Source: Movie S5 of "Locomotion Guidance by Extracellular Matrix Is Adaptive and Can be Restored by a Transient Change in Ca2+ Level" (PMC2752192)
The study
The authors plate goldfish (Carassius auratus) keratocytes, fast-crawling cells from scales, on glass printed with 10 µm-wide fibronectin lines, 30 or 40 µm apart. They ask how the pattern guides movement and how calcium, integrins and actin take part.

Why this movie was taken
MnCl2 is known to activate integrins by changing their conformation; here it is a chemical treatment to compare with calcium release inside the cell. The matching figure gives 5 mM MnCl2 added at time 0:00; the movie caption does not say what its clock counts from, but it is probably this addition. Live interference reflection microscopy (IRM), single greyscale panel, no fluorescent marker: dark areas are read as close adhesion to the substrate, bright areas as detachment. The fibronectin lines are not marked in the frames. One frame every 5 s; printed clock (min:sec) runs from 15:00 to 34:50. Scale bar 10 µm.

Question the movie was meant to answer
Does a keratocyte's contact with the substrate, its shape or its movement change during MnCl2 exposure, and if so how, where and when?

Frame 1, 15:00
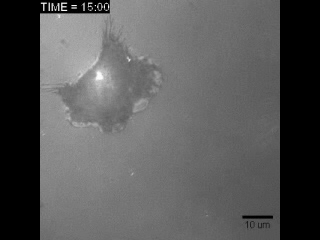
A fish keratocyte crawls by polymerising actin at the front of a broad, thin lamellipodium. Integrins grip fibronectin and transmit traction, while actomyosin contraction pulls the rear free and carries the cell body forward. Steady crawling needs attachment and release to stay in balance. Mn2+ shifts integrins toward their high-affinity conformation, so the experiment asks whether stronger gripping alone alters contact, shape or movement. If the clock counts from MnCl2 addition, this cell has already had 15 minutes of exposure, so there is no untreated baseline here.

The cell is now well spread, about 35 µm across, and closely attached: most of its underside is dark, out to near the margin. The diffuse pale centre probably marks the cell body, where the membrane lies farther from the glass; the compact bright spot within it is probably a particle. Two corners taper into fine fibres joined by a smooth, concave edge, as expected of a tensed, tethered rear; the fibres are probably retraction fibres, though one frame cannot exclude filopodia. The opposite margin is lobed, with bright patches where lamellipodial membrane is probably lifted or ruffling beyond the adherent zone. This suggests a front facing away from the concave edge, but the irregular outline differs from the smooth fan typical of fast keratocytes. The bare glass carries barely darker strips, about 10 µm wide and 30 µm apart, which are probably the fibronectin lines. One rear corner stands on such a strip, and the other lies on plain glass with fibres reaching away from it. Whether the cell is moving cannot yet be told.

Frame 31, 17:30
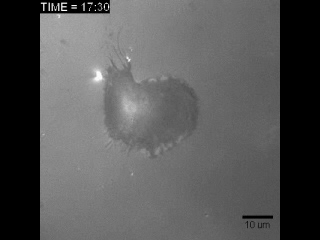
The keratocyte is moving and reshaping: Mn2+ has not locked its adhesions. Its rear corner on plain glass lets go first, pulling in within about 50 s and leaving thin fibres, which supports the retraction-fibre reading. Actomyosin contraction probably drives this release.

The resulting rear edge is straight and stays almost fixed from 15:50 along the outer border of the probable fibronectin line, while the opposite margin advances about 12 µm by 17:00 (roughly 6 µm/min). The cell therefore lengthens toward its front, and its closely attached area grows from about 425 to 590 µm² by 16:40, before easing to about 510 µm². The front then stops, just past the near border of the next strip. So the line border probably pins the rear, and strong integrin grip may add to it.

Side lobes extend until about 16:15, then withdraw, leaving more fibres, as protrusion concentrates in one rounded lamellipodium. Its front becomes more evenly dark, so membrane there now lies closer to the substrate, though lifted patches persist along one flank. Without an untreated baseline, Mn2+ cannot be named the cause.

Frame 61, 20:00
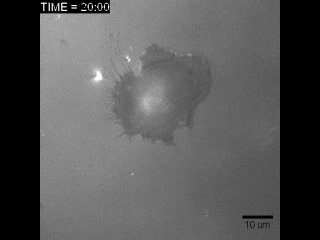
The keratocyte is turning: protrusion leaves its old front and restarts on a flank, so the lamellipodial actin machinery remains active. The stopped front draws back about 2 µm and flattens into a straight edge that lasts to about 19:10. Meanwhile a new lobe grows about 5 µm between 17:55 and 18:20, then slows. After 19:10 protrusion spreads from this lobe past the upper part of the stalled edge, while the opposite front corner withdraws into a toothed, notched margin. Lifted patches fade from that corner but appear at the new lobe's tip, so loose contact seems to accompany the shifting protrusion. In other work, keratocytes on highly adhesive surfaces also send protrusion along the leading edge in travelling waves (PMC3086868), so this shift would fit strong adhesion.

The pinned rear yields mainly after about 18:20, moving roughly 3–5 µm and leaving a fringe of short fibres. Many small adhesions are probably peeling separately under contraction, rather than releasing together. The cell body advances about 6 µm, while closely attached area rises to about 620 µm².

The stalled edge lies about 30 µm from the earlier rear edge, and both follow borders of neighbouring strips, so fibronectin lines probably guide both. A local loss of actin assembly could still contribute to the stall.

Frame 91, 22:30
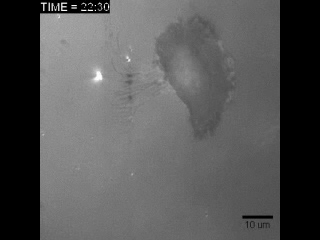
The keratocyte has broken free of its pinned rear and is crawling again, now broader across its path than along it. Protrusion restarts first: by 20:25 lamellipodium has refilled the notched front corner. From about 20:45 the lower rear margin sweeps inward across plain glass, over 15 µm in half a minute, and halts at the near border of the next strip. This leaves a narrow tail tethered to the old fringe of fibres. The front and a lower side lobe extend, with a lifted rim at the front by 21:15.

The tail hardly moves from 21:40 to 22:05, then retracts about 9 µm by 22:30. The cell body shifts about 3 µm in those 25 s, roughly twice its preceding pace. Stored tension was probably released as the last grips failed under actomyosin pull. Dark spots and long fibres stay on the glass, probably membrane and adhesion remnants, so some bonds to the glass outlasted their link to the cell.

The spots line up about 10 µm ahead of the old rear edge, at the far border of the same strip. The cell therefore kept its last grip at the final edge of fibronectin before plain glass. Strong rear grip fits integrin activation, but keratocytes can also form such tails without Mn2+.

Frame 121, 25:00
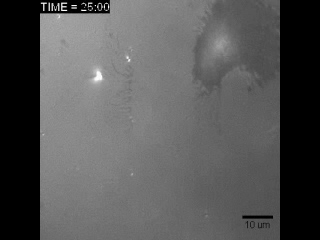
The keratocyte repeats its grip-and-release cycle one line-spacing further on, so substrate pattern now better explains where its rear pins. The front idles until 22:55, then advances at about 8 µm/min, and its lifted rim gives way to an evenly dark, close-contact lamellipodium by 24:35. The upper rear lifts at 22:55, then pulls in about 7 µm between 23:20 and 23:45, probably under actomyosin tension.

The rear halts as a straight edge until about 24:35, parallel to the old fibre fringe. The fringe and the new rear lobe are each about 9–10 µm wide and 30 µm apart, matching the strips. From 24:35 the lower margin arches inward beside this lobe, probably over unprinted glass where integrins hold less well.

From about 24:10 the cell body also turns along the line, and it brightens, perhaps lifting from the glass. The cell's upper end leaves the field from about 23:45 and its front from about 24:30, so its full area and leading edge can no longer be judged. Mn2+ may strengthen the pinning, but it has not prevented release or crawling.

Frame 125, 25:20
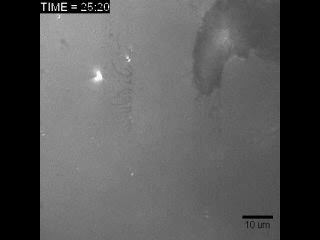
The keratocyte is sorting its adhesions by place: it holds its rear lobe while peeling away the lower margin beside it. That margin withdraws about 6–9 µm on its outer side by 25:10, then slows sharply. The arch beside the lobe deepens by about 3–4 µm, and lifted patches along its retreating edge suggest that adhesions fail just before the membrane pulls in. Actomyosin contraction probably supplies the force, and the quick-then-slow course fits tension being spent as weak bonds break.

The lower part of the lobe keeps its straight outer side and its tip stays in place, while the rear margin farther up slants away from the line, edged with short spikes. The lobe's loosely attached, notched end becomes smoother and more evenly dark by 25:15–25:20, so contact there probably tightens. The lobe is now a tongue 9–10 µm wide, filling the strip taken to be a fibronectin line.

The cell body moves about 2.5 µm away from the lobe tip, and its bright zone dims, so the earlier possible lifting is not progressing. The cell's far end and front are outside the field, so whether the whole cell lengthens cannot be told. Mn2+ could be strengthening the lobe's grip, but adhesion elsewhere still releases within seconds.

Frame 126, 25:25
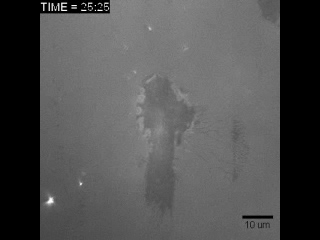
The keratocyte has given up most of its broad spread across the substrate and drawn itself largely onto one fibronectin line. The stage was re-centred here, but the same debris and tongue identify the same cell. It now lies about 46 µm long on the tongue's line, with its sideways lamellipodium reduced to a lobe on one flank. Its closely attached area is about 340 µm², little more than half of what it held when last wholly in view. Long retraction fibres run from the flank lobe to a new fringe of remnants. That fringe starts one line-spacing, about 30 µm, from the tongue's matching edge and repeats the old one, as expected if the cell had gripped the next line and then peeled off under contraction.

The tongue's sides hold, its ragged tip retreats only about 2–3 µm, and the cell body shifts roughly 11 µm along the line and 5 µm onto it. So much change in 5 s is implausibly fast for this cell, so an unrecorded pause is likely and rates are unreliable.

Rounded, ringed pale patches on the outer flank are probably small blisters or ruffles of lifted membrane off the line. Adhesion still releases despite Mn2+. A separate dark contact at the field's corner is probably a neighbouring cell.

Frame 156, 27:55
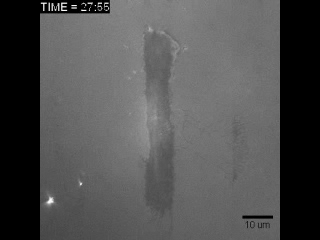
The keratocyte is now crawling along one fibronectin line, but its front outruns its pinned rear, stretching it from about 46 to 60 µm. Actin assembly evidently continues: the blunt front advances about 15 µm (roughly 6 µm/min) without a long stall, and dark, close contact forms behind it. The rear tip barely moves, and the cell body creeps only a few micrometres, so contraction has not yet broken the rear grip.

Contact also tightens. The rear underside darkens from about 13% to 18% below the bare glass while the remnants nearby do not, so refocusing is an unlikely cause. Closely attached area grows from about 340 to 435 µm².

The remaining flank lobe shrinks to a ragged stump by 25:50 and to fibres by 26:40, while the blisters on the opposite flank thin to a narrow rim. Lifted membrane briefly edges both sides of the front near 27:30, then spreads from one corner. Membrane probably probes the unprinted glass without gripping it firmly, leaving close contact about 8–10 µm wide. The neighbouring contact at the field's corner recedes from view by 26:45.

Strong, tightening grip fits integrin activation by Mn2+, though confinement to a narrow line could also elongate the cell and concentrate its adhesion.

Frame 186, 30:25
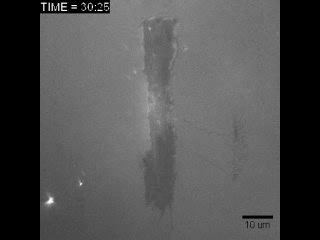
The keratocyte is still stretched between an active front and a pinned rear, but its front now stalls while its cell body catches up. Close contact fills the front corner by 28:30; the leading edge then gains under 1 µm until 29:35 and about 3 µm more by 30:25, and the cell reaches roughly 64 µm. Actin assembly probably continues during the stall. The lifted flap at one front corner withdraws, and small side bulges and narrow lifted rims form just behind the front, yet none spreads far beyond the fibronectin line. High membrane tension in the stretched cell could slow the front, but a local lapse in actin assembly is possible too.

The pale body zone drifts forward about 5 µm, and close contact at the cell's waist becomes patchy, so adhesion is concentrating at the two ends; in all, closely attached area creeps up to about 490 µm². Contraction probably draws the body forward while the rear, frayed into short spikes, barely yields. Mn2+-activated integrins could hold it, but line confinement remains an alternative.

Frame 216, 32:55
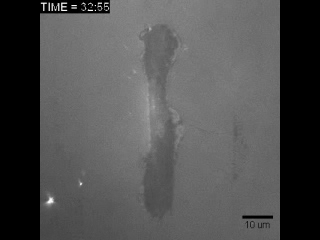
The keratocyte is losing its single direction: its front collapses and regrows while its former rear begins to protrude, so both ends now compete along the fibronectin line. The front gains about 1–2 µm by 30:50 and stops. Between about 31:20 and 31:50 it caves in, by some 5 µm at its sides and about 8 µm in the middle, leaving spikes still fixed to the glass. By 32:30 a rounded, closely attached lobe has regrown the middle by about 4 µm, so actin assembly was interrupted, not abolished.

Lifted membrane appears along the rear flanks from 30:50, before the collapse. After 32:05 the rear tip extends about 3 µm in 40 s, its frayed edge becoming smoother, while the front is also regrowing. Actin polymerisation probably drives this too. The cell body stops advancing, and the waist narrows from about 8 to 6 µm as a side adhesion withdraws, probably because contraction pulls between two gripping ends. From about 32:15 lifted membrane and close contact start creeping forward from the rear shoulder along the waist, by about 3 µm.

The rear is therefore no longer just a passively held tail. Mn2+-activated integrins could stabilise both ends, but confinement to a narrow line could also favour this two-ended state.

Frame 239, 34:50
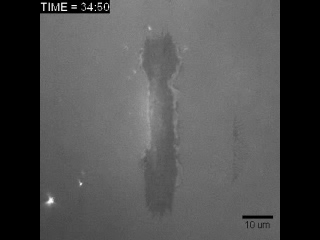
The keratocyte is stalling on its fibronectin line: both ends finally withdraw, and it shortens from about 64 to 59–60 µm. The regrown front holds until 33:15. A cleft opens by 33:35 and deepens by 33:50, leaving two prongs that shrink to spikes, so contraction probably outpaces actin assembly while a few adhesions hold. The rear tip gains about 1 µm more by 33:35, holds until about 34:10, then yields roughly 1 µm, so its protrusion was brief and two-ended competition has not persisted.

Protrusion instead travels along the flank. The creep of lifted membrane up the concave waist continues, and close contact fills in behind it over some 12 µm between about 33:00 and 34:00, fastest after 33:25, restoring the waist to about 8–9 µm. Spreading again stops near the line edge. The shortening cell thus still keeps about 500 µm² closely attached. The fibre to the neighbouring fringe fades, probably detached.

Mn2+ has therefore neither frozen adhesion nor abolished protrusion. The cell has gone from broad crawling to elongated, stalled contact on one line, but without an untreated baseline, Mn2+ and line confinement cannot be separated.

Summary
The keratocyte crawls by coupling actin-driven protrusion at the front to integrin grip on fibronectin and, probably, actomyosin-driven release at the rear. The fibronectin lines are only just visible as faint strips about 10 µm wide and 30 µm apart, and the cell's straight edges, tongue and remnants fall on them. At 15:00 the cell is broad and closely attached. By 17:00 its front has advanced about 12 µm and stopped at the next line while the rear stays pinned. Protrusion then shifts to a flank, and the rear peels away until the last tail, held at the far border of its line, releases near 22:30, leaving fibres and dark spots. It grips again one line-spacing further on and partly leaves the field. From 24:35 its margin arches inward beside a tongue of firm contact. At 25:25, after a stage shift and probably a pause, the cell lies mostly along one line. It stretches from about 46 to 64 µm by 30:25 while contact tightens. The front caves in by 31:50 and regrows, the rear briefly protrudes, and by 34:50 both ends withdraw while contact spreads along the waist.

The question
Partly answered. Contact, shape and movement all change during MnCl2 exposure. Close contact widens from about 425 to 650 µm² between 15:00 and 20:50, then shrinks to about 520 µm² after the tail releases. On the single line it grows again, from about 340 µm² at 25:25 to about 500 µm², and the rear contact darkens by 27:55. The cell turns from crossing the lines to following one, elongates, and stalls after 30:50. While crossing (18:00–23:30) it averages only about 5 µm/min; in the companion calcium movie one keratocyte crawls at roughly 19 µm/min before calcium release. A DTT-exposed companion cell also stays anchored to one straight edge for many minutes. Stronger, slower adhesion therefore fits integrin activation, yet adhesions still release, so Mn2+ does not freeze the cell. The decisive transition falls largely in the probable gap between 25:20 and 25:25. With one cell, no untreated control and no record before 15:00, the movie cannot show that Mn2+ caused the change.

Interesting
1. The cell leaves dark spots and fibres on the glass, the spots at the far border of a line (22:30). Some bonds to fibronectin probably outlast the link to the cell, so release may occur by membrane or integrin–cytoskeleton rupture. Moderately sure. Test: label integrin, talin and membrane, and compare remnants with and without Mn2+.

2. Protrusion travels along the margin: round the front at 17:55–20:00, and up the waist at 32:15–34:00, where it stops at the line edge. Keratocytes on highly adhesive surfaces show travelling protrusion waves (PMC3086868), so strong grip may cause both. Fairly sure of the pattern, less of the cause. Test: image fluorescent fibronectin and actin together, vary line width, and add Mn2+ during recording.

3. The stretched cell briefly protrudes at its former rear (32:05–32:45). A fallen front could free actin assembly elsewhere, perhaps through lower membrane tension. However, rear flanks were already lifting at 30:50, and the rear tip extends while the front regrows, so a cell-wide burst of actin assembly fits as well. This is a guess from one event. Test: measure membrane tension while imaging actin at both ends, and inhibit myosin II in cells on single lines with and without Mn2+.

